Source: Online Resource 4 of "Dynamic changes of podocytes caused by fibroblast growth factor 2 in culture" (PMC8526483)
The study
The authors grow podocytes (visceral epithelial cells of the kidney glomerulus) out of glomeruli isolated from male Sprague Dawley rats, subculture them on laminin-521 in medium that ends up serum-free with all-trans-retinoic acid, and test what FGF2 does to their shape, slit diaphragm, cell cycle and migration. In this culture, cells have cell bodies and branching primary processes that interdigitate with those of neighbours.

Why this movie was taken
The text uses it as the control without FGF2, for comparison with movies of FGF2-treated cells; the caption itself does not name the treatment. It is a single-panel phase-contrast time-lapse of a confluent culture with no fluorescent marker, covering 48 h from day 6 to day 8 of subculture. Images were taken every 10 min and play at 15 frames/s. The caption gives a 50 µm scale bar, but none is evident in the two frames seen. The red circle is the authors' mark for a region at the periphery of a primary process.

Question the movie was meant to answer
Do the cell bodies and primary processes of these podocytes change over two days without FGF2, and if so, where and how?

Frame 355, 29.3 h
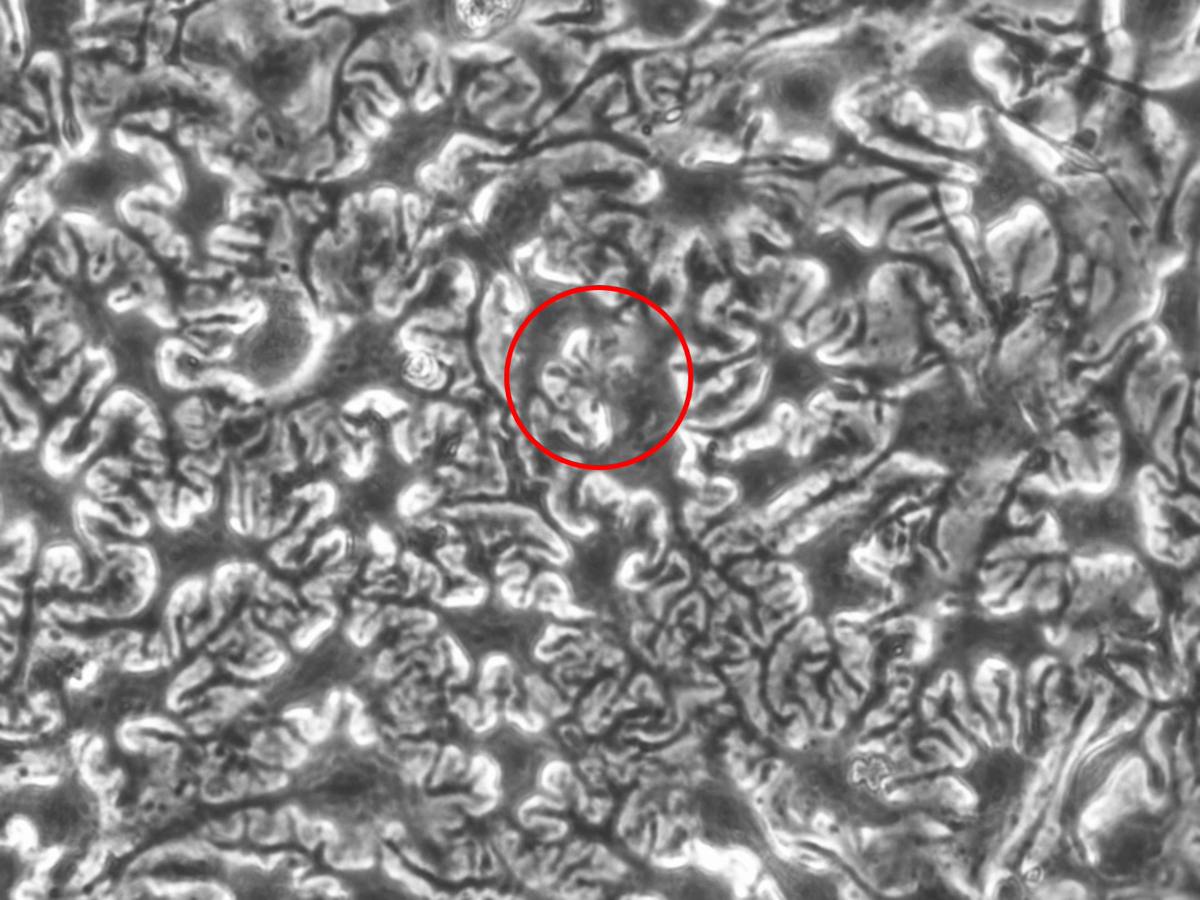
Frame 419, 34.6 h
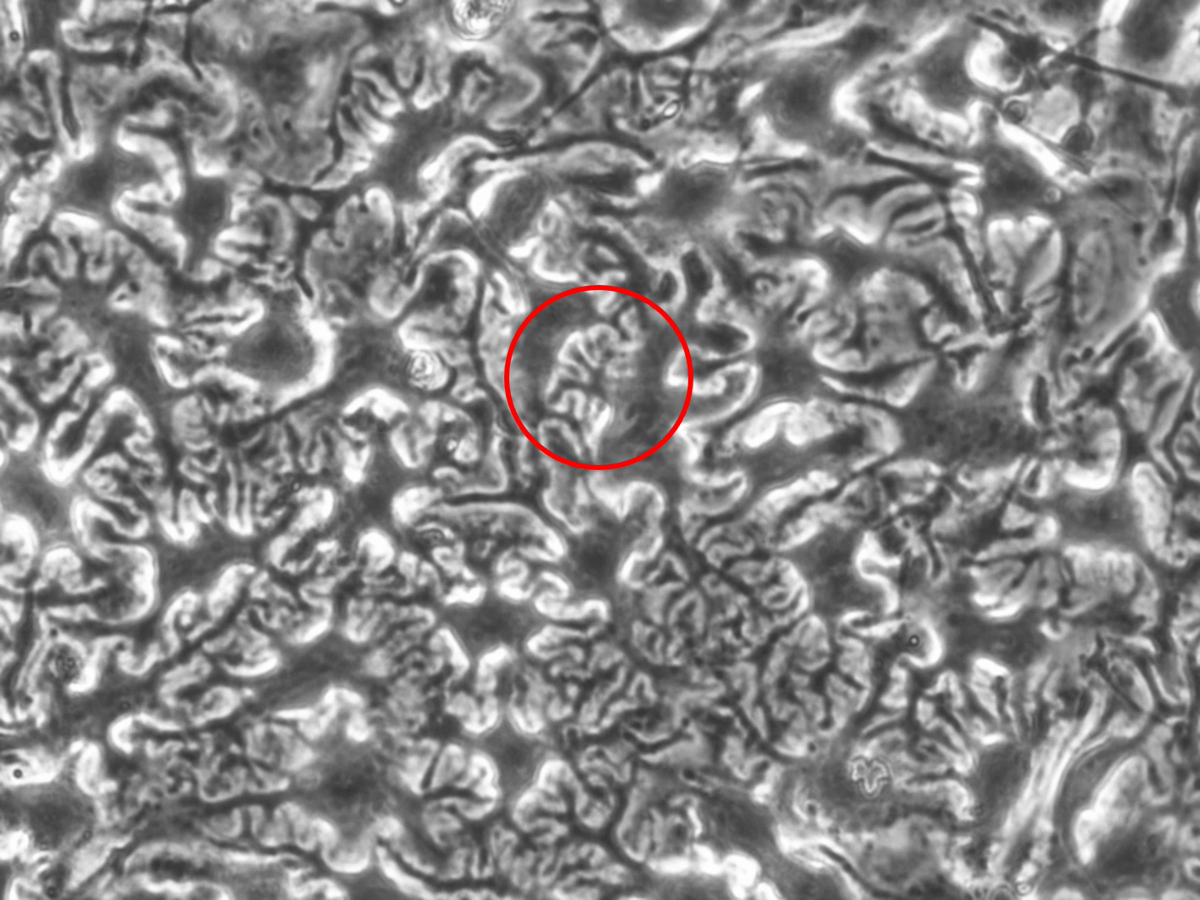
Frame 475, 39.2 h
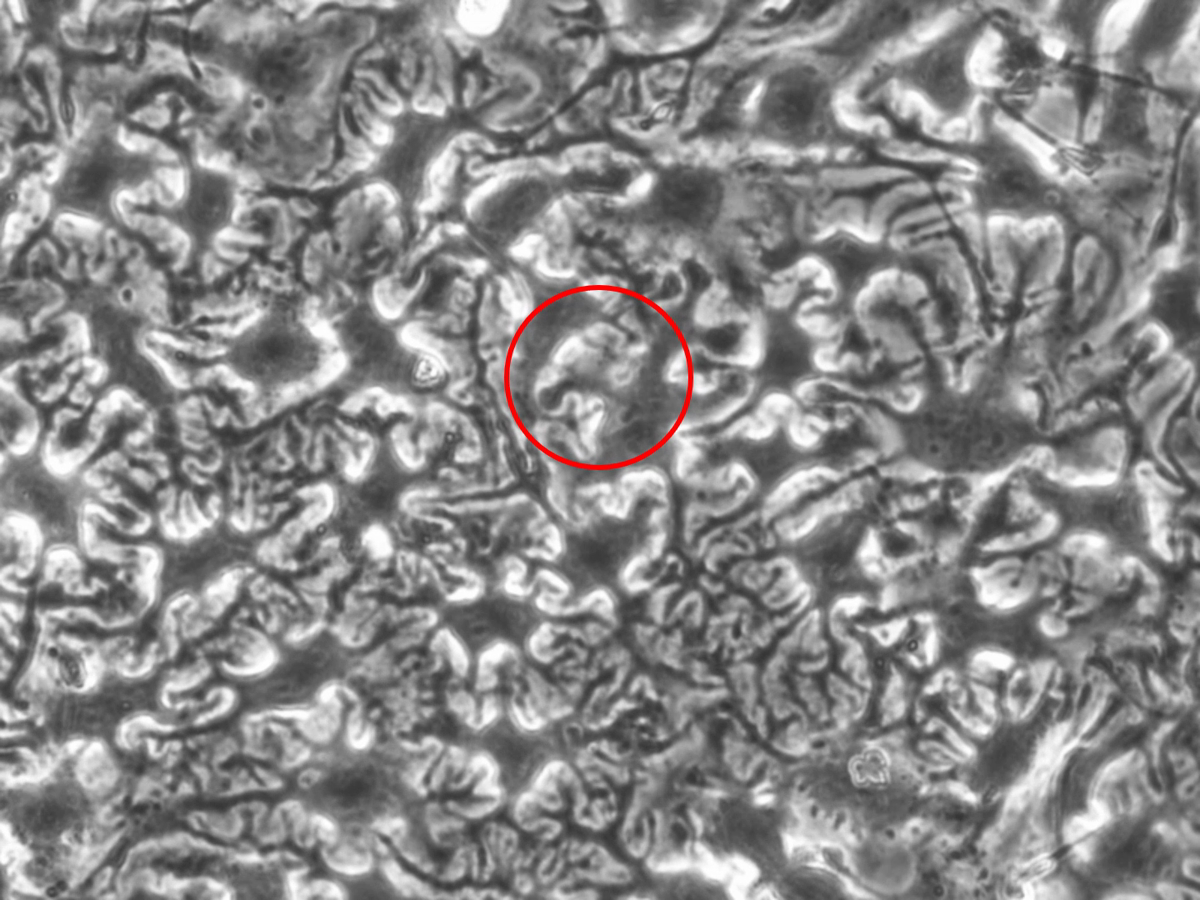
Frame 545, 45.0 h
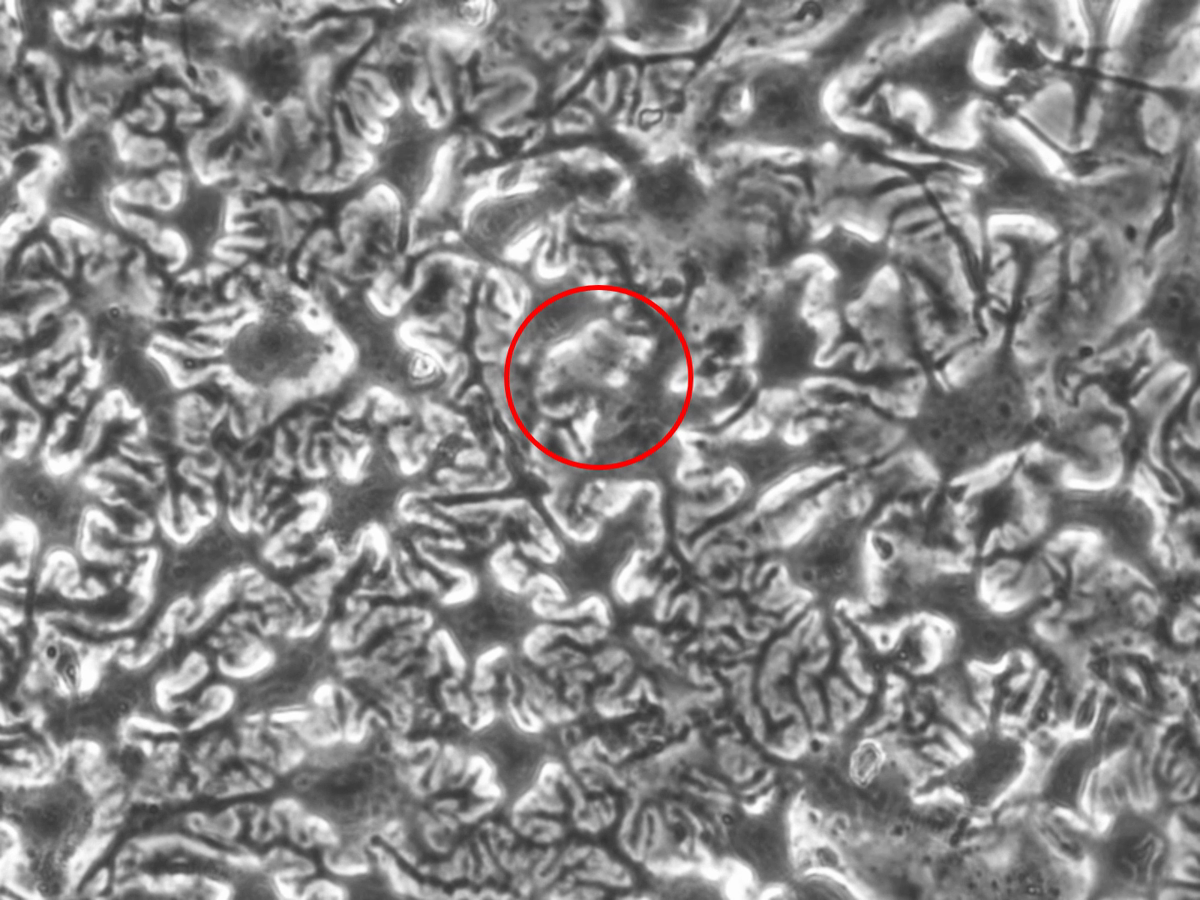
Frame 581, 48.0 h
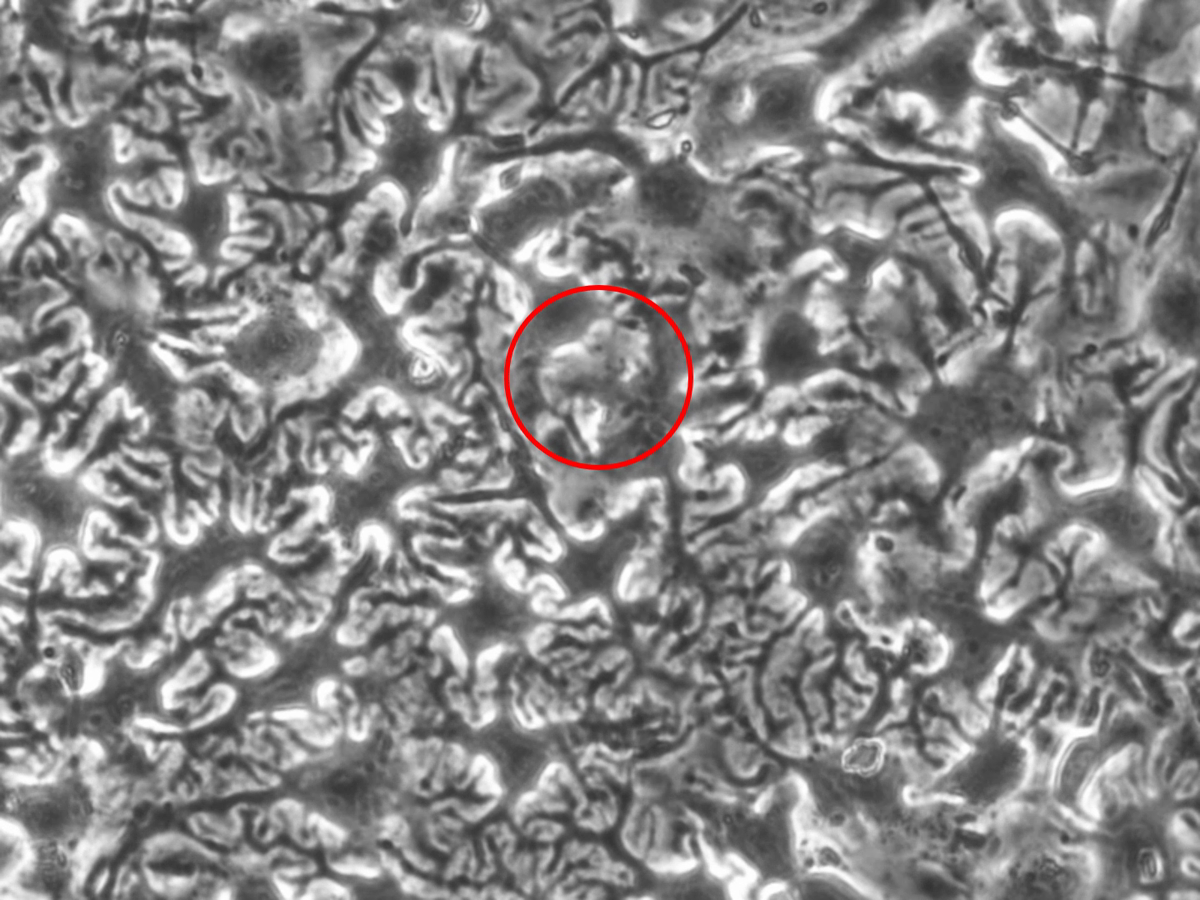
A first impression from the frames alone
One podocyte flattens and loses its interdigitations without FGF2 and does not recover. From about 30 h this cell's dark centre becomes ringed by pale, speckled cytoplasm, and the neighbouring folds blur and mostly vanish. They are still sparse at 48 h, while other smoothed margins recover. This resembles foot process effacement in a single cell, in a control culture whose total outline stays nearly constant, so a whole-field average would hide it. Comparing it to effacement is my inference. A neighbour sliding over the cell would look similar.

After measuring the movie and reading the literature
One untreated podocyte flattens and unfolds its edges
In the one control movie of rat kidney podocytes grown without added growth factor, one cell's interlocking folds largely gave way over about 20 hours to a thin pale sheet, with only slight, patchy refolding by the end; the cause, and whether the sheet belongs to that cell, were not tested.

Podocytes in this culture resemble those in the kidney: a dark cell body sends out branching processes that interlock with neighbours. The first reader noticed that, without FGF2, one cell up and right of the red circle lost this pattern. That is in the pixels, for 1 cell in 1 control movie. Until about 20 h it is star-shaped with bright folded margins. At 21-24 h the margins fade in three of four sampled directions, and pale granular cytoplasm then widens around the body. A fixed grid ranks the site lowest of 109 large tiles (0.73) and gives it the three lowest of 334 small ones (0.47-0.63). Pale-sheet area grows from about 120 to 7000 px, a peak inflated by a brief whole-field contrast dip near 40 h that the local loss precedes and outlasts.

Several measurements cut against the first wording. The change begins nearer 22 h than 30 h. Recovery is slight but present: contrast and sheet area move back, two of the cell's own blocks lose over half their sheet, and arcs of folds return. Two of the five lowest small tiles lie elsewhere. The whole control field also drifts, with pale sheet rising from 3.8% to 6.5%. The body itself does not enlarge.

The same measure detects the culture-wide change at 40 ng/ml FGF2 (36% of tiles below 0.71, against 1.5% in control), but little at 10 ng/ml.

What cannot be tested comes first in judging the cause: there is no membrane label, no staining of this field, no second control and no imaging after 48 h. The likeliest reading, about 65%, is that the cell itself thinned and spread. Overlap by a neighbour remains possible, since fold shadows persist in the sheet. No mitotic rounding was seen, densely sampled after frame 301 but only coarsely before. Calling it foot process effacement goes too far, because the authors say foot processes cannot be resolved by phase contrast.

The paper describes control cells as unchanged apart from slight movement and branch turnover; its control figure contains some smoother cells, and Fig. 3 was not opened. The nearest known result is the paper's own FGF2 effect; variation among cultured podocytes is also known. What remains is a single untreated example, probably the extreme of ordinary remodelling, and a reason to score cells singly.

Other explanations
1. A neighbour's thin margin slides over or under the folds: about 22%. For: residual fold shadows, partial reappearance, and the neighbour to the upper right also spreads. Against: by eye no neighbour's edge was seen to cross the body, and change opens in several directions within about 3 h. Not excluded.
2. Mitosis or binucleation, which the paper links to lost branches: about 8%. Against: no rounding seen in frames 301-395 (every 10 min), 395-443 (10-20 min) or 443-581 (about 15 min), nor at 30-60 min steps in frames 201-311. Weakness: before frame 201 views were hours apart, so an earlier mitosis, or a brief one before frame 301, could have been missed. Cell-cycle entry without mitosis is untestable.
3. Focus, drift, exposure: about 2%. Against: the strongest fall in the interior, outlasting the whole-field dip.
4. Sick or dying cell: about 3%. Against: no shrinkage, blebbing or detachment by 48 h.
5. Ordinary control remodelling at its extreme: compatible with the best reading, and probably the right frame for it. For: 20 of 234 control blocks gain more than 0.15 sheet and 9 of those 20 end below half their peak, including two of this cell's own (blocks overlap).

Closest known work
PMC8526483 (source, opened): nearest. Same shape change, loss of branching and interdigitation, but driven by FGF2 across the culture. What is left as new is one cell doing something similar in the control movie, with a time course.
PMC10177567 (opened): variable expression of morphology genes between podocytes in one dish, and TGF-beta making cells flatter with fewer, wider processes. It differs in using immortalised cells; the passages read give no spontaneous single-cell time course.
PMC3624791 and PMC12006314 (not opened, search abstracts only): cell-cycle re-entry conflicts with keeping foot processes; leads only.
PMC11992033 (not opened, abstract only): Lifeact marker in podocytes; a possible tool.

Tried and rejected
Focus or drift artefact. Mitotic rounding, not seen but incompletely sampled before frame 301. A comparable event in 10 ng/ml FGF2: none. Brightness over the cell body as a rounding detector failed because the window overlapped bright margins. Dark-body area had no consistent trend: 2959 px at the start, 1645 at 33-36 h, 2903 at the end, so body enlargement is not supported. Six further searches gave no direct match (seven searches in all counting the mitosis one); the group's 2018 culture paper was not found in the open part of the library.

